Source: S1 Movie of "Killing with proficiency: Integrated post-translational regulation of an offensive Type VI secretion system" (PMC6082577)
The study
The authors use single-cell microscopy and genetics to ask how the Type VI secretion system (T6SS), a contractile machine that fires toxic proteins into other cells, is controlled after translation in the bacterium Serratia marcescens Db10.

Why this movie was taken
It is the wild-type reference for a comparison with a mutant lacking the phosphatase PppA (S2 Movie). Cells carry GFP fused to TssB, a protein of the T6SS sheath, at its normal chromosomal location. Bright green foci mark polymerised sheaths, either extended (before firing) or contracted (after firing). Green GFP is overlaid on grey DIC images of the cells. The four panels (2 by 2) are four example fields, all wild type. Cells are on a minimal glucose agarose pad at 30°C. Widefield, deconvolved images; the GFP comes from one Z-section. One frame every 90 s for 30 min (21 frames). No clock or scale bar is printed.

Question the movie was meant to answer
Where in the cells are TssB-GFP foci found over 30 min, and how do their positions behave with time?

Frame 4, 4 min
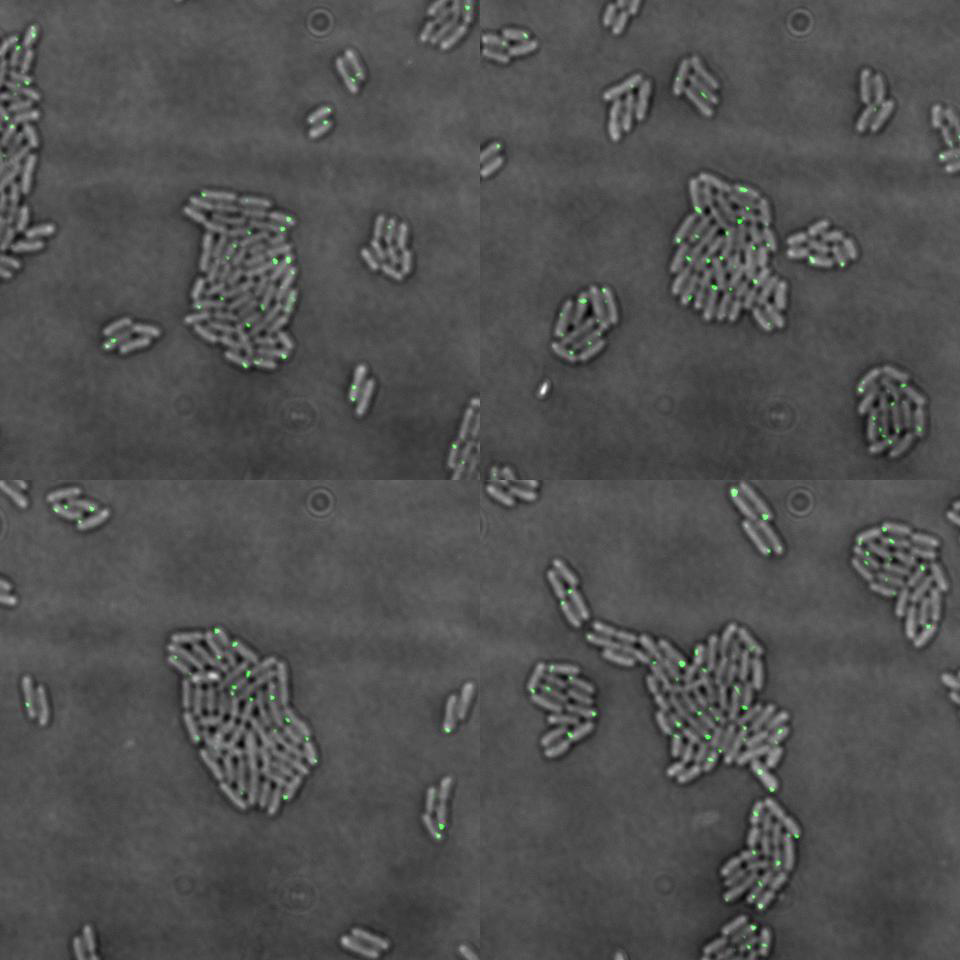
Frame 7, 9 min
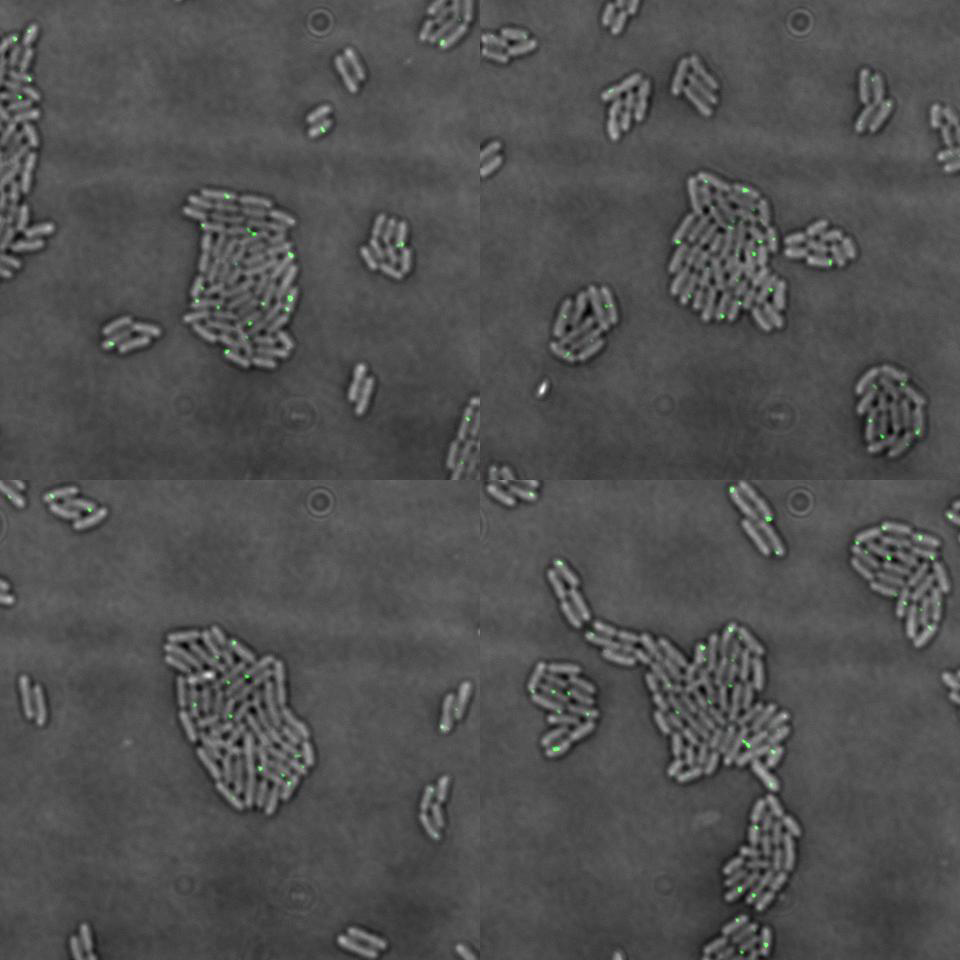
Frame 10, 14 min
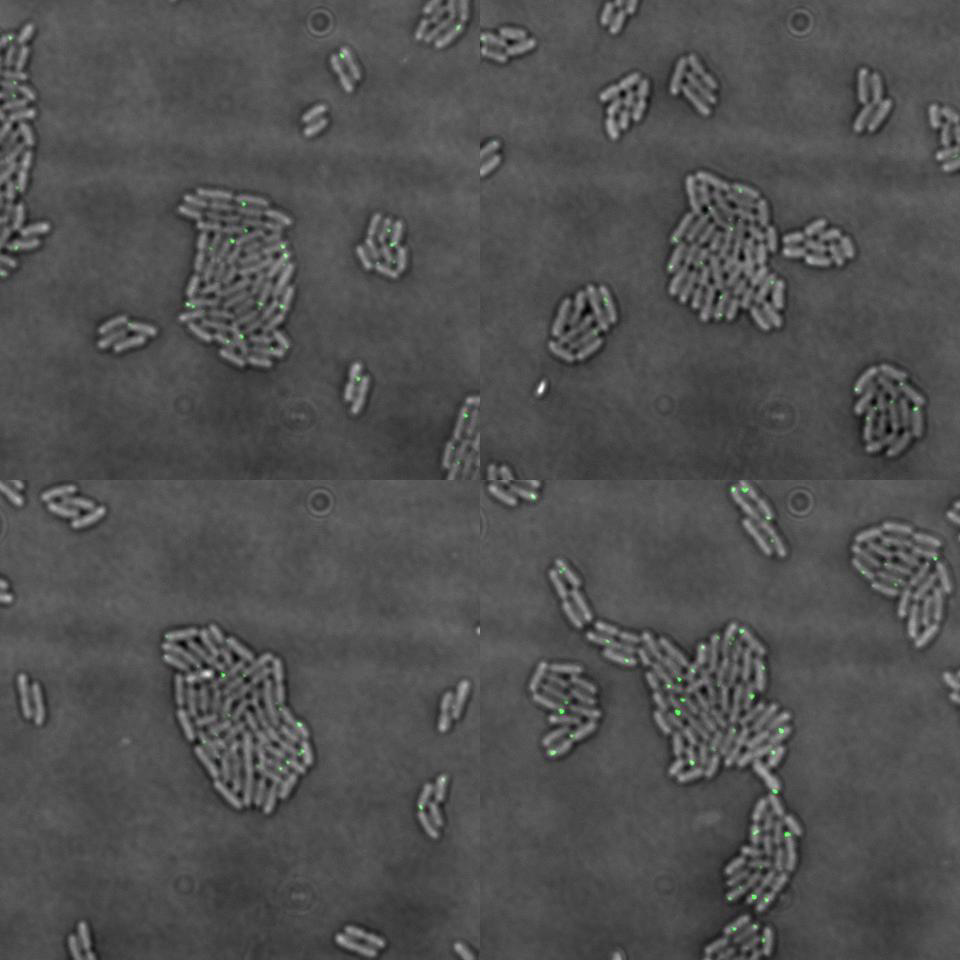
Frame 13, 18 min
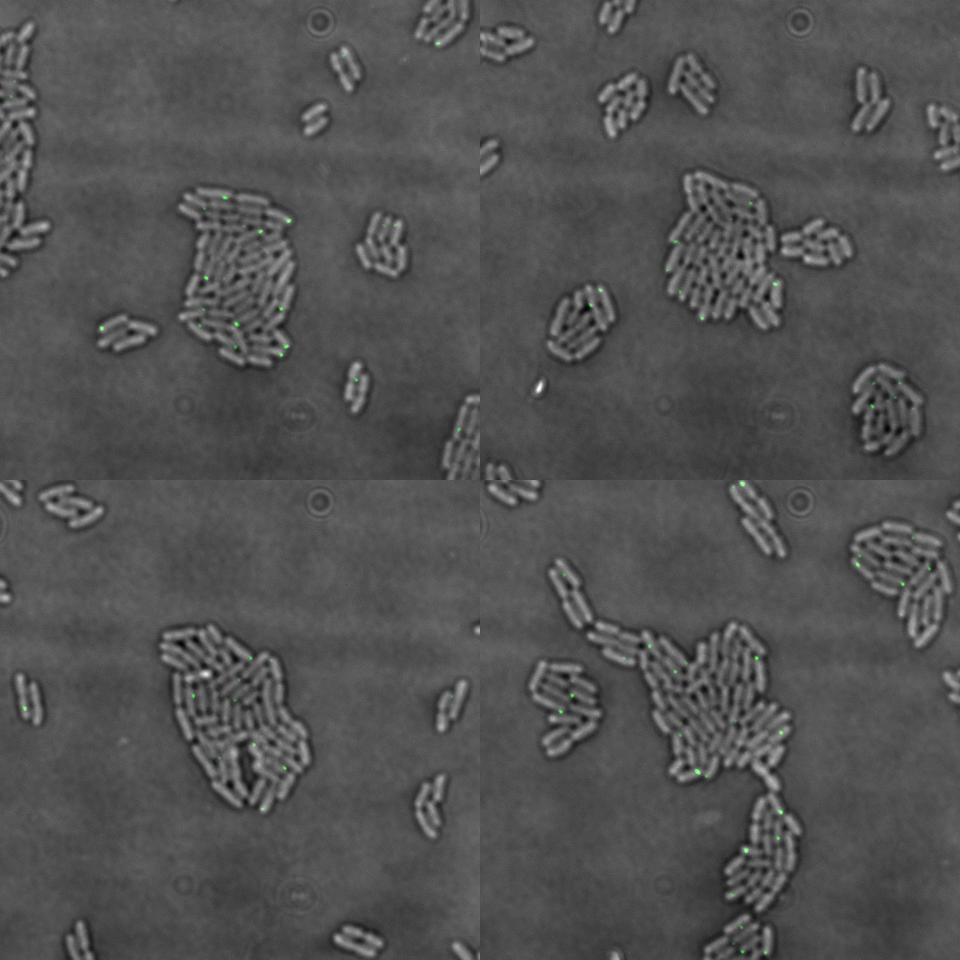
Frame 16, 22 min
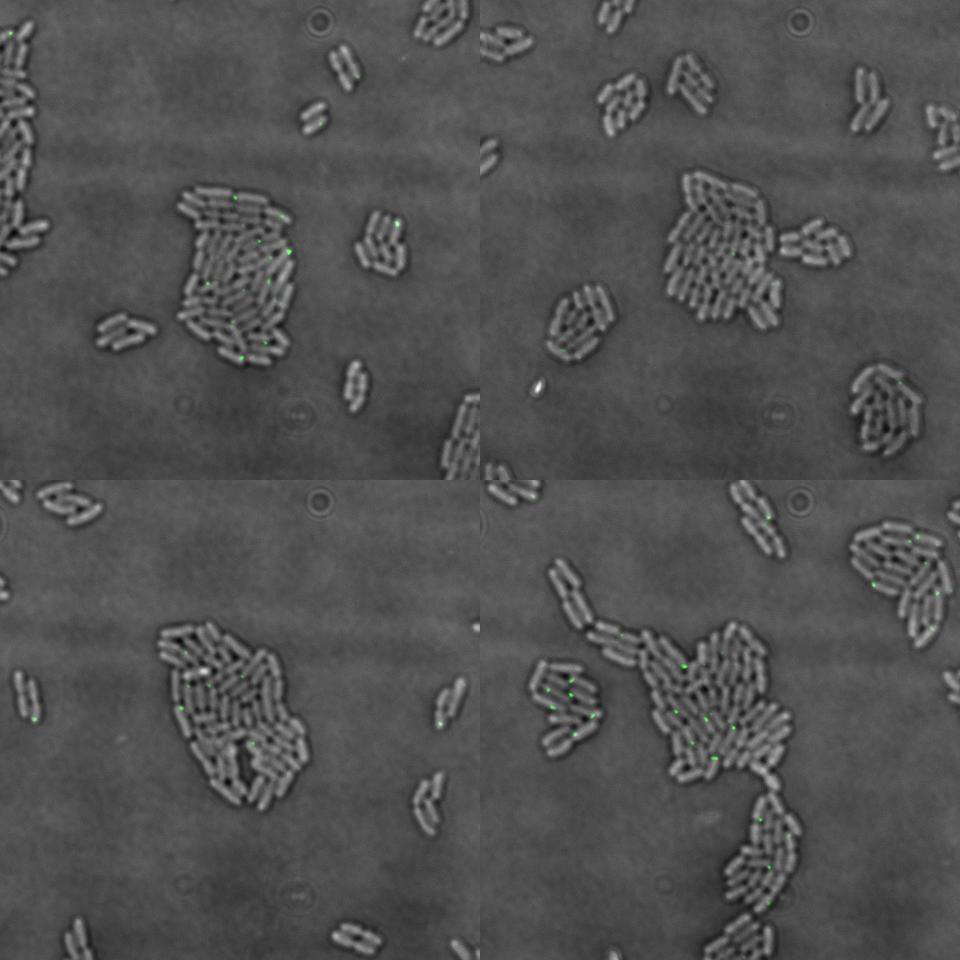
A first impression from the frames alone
A long cell vanishes from a packed row within 90 s while cells above the hole change orientation. Seen: the colony is continuous at 14 min. At 15 min it has a dark elongated hole about one long cell in size. Cells beside the hole stay almost in place, while cells just above it go from mostly upright to more sideways. Inference: one cell lysed, or it buckled out of the layer and released stored compression. Slow growth-driven separation does not fit so fast a change. If it lysed, kin killing, prophage or colicin-like lysis, and light damage are all possible. The background predicts no cell loss because sisters carry immunity proteins.

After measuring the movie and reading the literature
A cell vanishes from a packed bacterial colony
In one of eight filmed fields, an unusually long rod in a crowded Serratia colony disappeared between two frames 90 seconds apart and left a cell-shaped hole; it probably burst, but being pushed out of the layer cannot be ruled out.

One long rod is lost from one crowded Serratia colony: 1 of 8 fields, 1 of 160 frame pairs. What happened to it cannot be tested in this file, because there is no dye, no usable cytoplasmic signal and no Z-stack.

For the first 13.5 min the rod, about 72 px long against 31-33 px for two measured neighbours, lies upright in the lower part of the colony. It may be a predivisional cell or two unseparated sisters. One frame later it is gone. Brightness at its position falls from about 90 to 56. The hole is 699 px when first seen and 698 px at 30 min, so it opened in one step. The changed patch, 3,681 px, is the largest in either movie; the next is 1,044 px. The surrounding colony hardly moves, so drift or focus is not the cause. The strip just above the hole turned from near upright to about 80 degrees sideways in the same interval, while the next row stayed upright. The first reader's observation therefore holds.

Three measurements narrow the interpretation. First, neighbours can rearrange abruptly without any hole: two such snaps are seen in the mutant movie, so the reorientation by itself does not indicate cell death. Second, a cell touching the rod had already blurred one frame earlier; this suggests tilting as much as damage, and its size is unremarkable, 7th of 18 local changes. Third, a pale ghost-like body is visible on the pad of another field, whereas the hole holds no identifiable ghost.

Lysis remains the best explanation, about 60%: the rod was in focus until it vanished, the void roughly matches its footprint and stays empty, and no displaced body is seen. Explosive lysis in P. aeruginosa is fast enough and favours long or dividing cells. Escape out of the layer, about 30%, is a live rival: colonies on pads do buckle. It explains the earlier blur but not the lasting hole or the missing blurred body. Kin killing by the secretion system is not supported: the weak focus beside the rod in frame 10 was preceded by stronger ones with no effect.

The source paper does not mention the event. S3 Fig shows this colony only before the loss. Its Methods describe eleven Z-sections per time point; those at 12, 13.5 and 15 min could decide between lysis and escape. With one event, nothing can be said about rate, strain or cause. It is a single, modest example of known kinds of event.

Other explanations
1. Mechanical escape out of the focal layer (buckling), about 30%. For: blur beside the rod in frame 10; bright overlap-like spot at the same site in frame 1; sudden snaps without loss in S2 show stored mechanical stress in such colonies; E. coli colonies on pads buckle. Against: blurred out-of-plane cells can be seen in S2, yet no new long blurred body is seen; the hole stays open while the colony hardly moves. Not excluded without Z-sections.
2. Snap within the plane without cell loss, about 5%. The S2 snaps left no open hole; no in-plane position was found for the missing rod, though cells were compared by eye, not segmented and counted.
3. Kin T6SS killing as the cause: not supported, under 5%. A weak focus (12) sat beside the rod in frame 10; stronger ones sat there in frames 1, 3, 6 and 7 without effect, none in 8-9.
4. Prophage, bacteriocin or light damage as causes of lysis: untestable here.
5. Slow separation, under 3%: hole full size at once.
6. Drift, focus, splice or lamp artefact, under 2%.

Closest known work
Nearest: PMC4834629 (opened), explosive lysis of single P. aeruginosa cells, often long or dividing. Same: abrupt loss of an isolated long cell. Differs: round stage, eDNA and endolysin shown there; none here.
PMC4208374 (opened): E. coli colonies buckle into a second layer under agarose. Differs: second layer imaged; no persistent hole described in the passages read.
PMC4353708 (opened): colicin expression and lysis in single E. coli with reporters.
PMC4348357 (opened): P. aeruginosa kin lysis caused by rivals, scored by an 80% fluorescence drop between frames.
Search hits not opened: PMC10432266, PMC5961919, PMC5778951, PMC8599862.
Left as new: only a single example in a Serratia microcolony; the limited search found no report of it.

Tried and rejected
Drift or splice. Gradual opening. The frame 9-10 blur as a special trigger: weakened, 7th of 18. Reorientation as a sign of cell loss: weakened, since snaps without a hole occur. Colony outline as a pressure gauge: flat and noisy after frame 10, but some other colonies also flatten. T6SS focus as cause. Refractile body near (205, 673): unchanged apart from the faulty frame 18. Faint line in the hole as a ghost: could be plain pad between dark halos. In an earlier draft I said the top alternatives had all been viewed; one (-17.7) had not, and is now viewed: a small rearrangement at the field edge, no clear cell loss. Not every one of the 18 components was viewed.

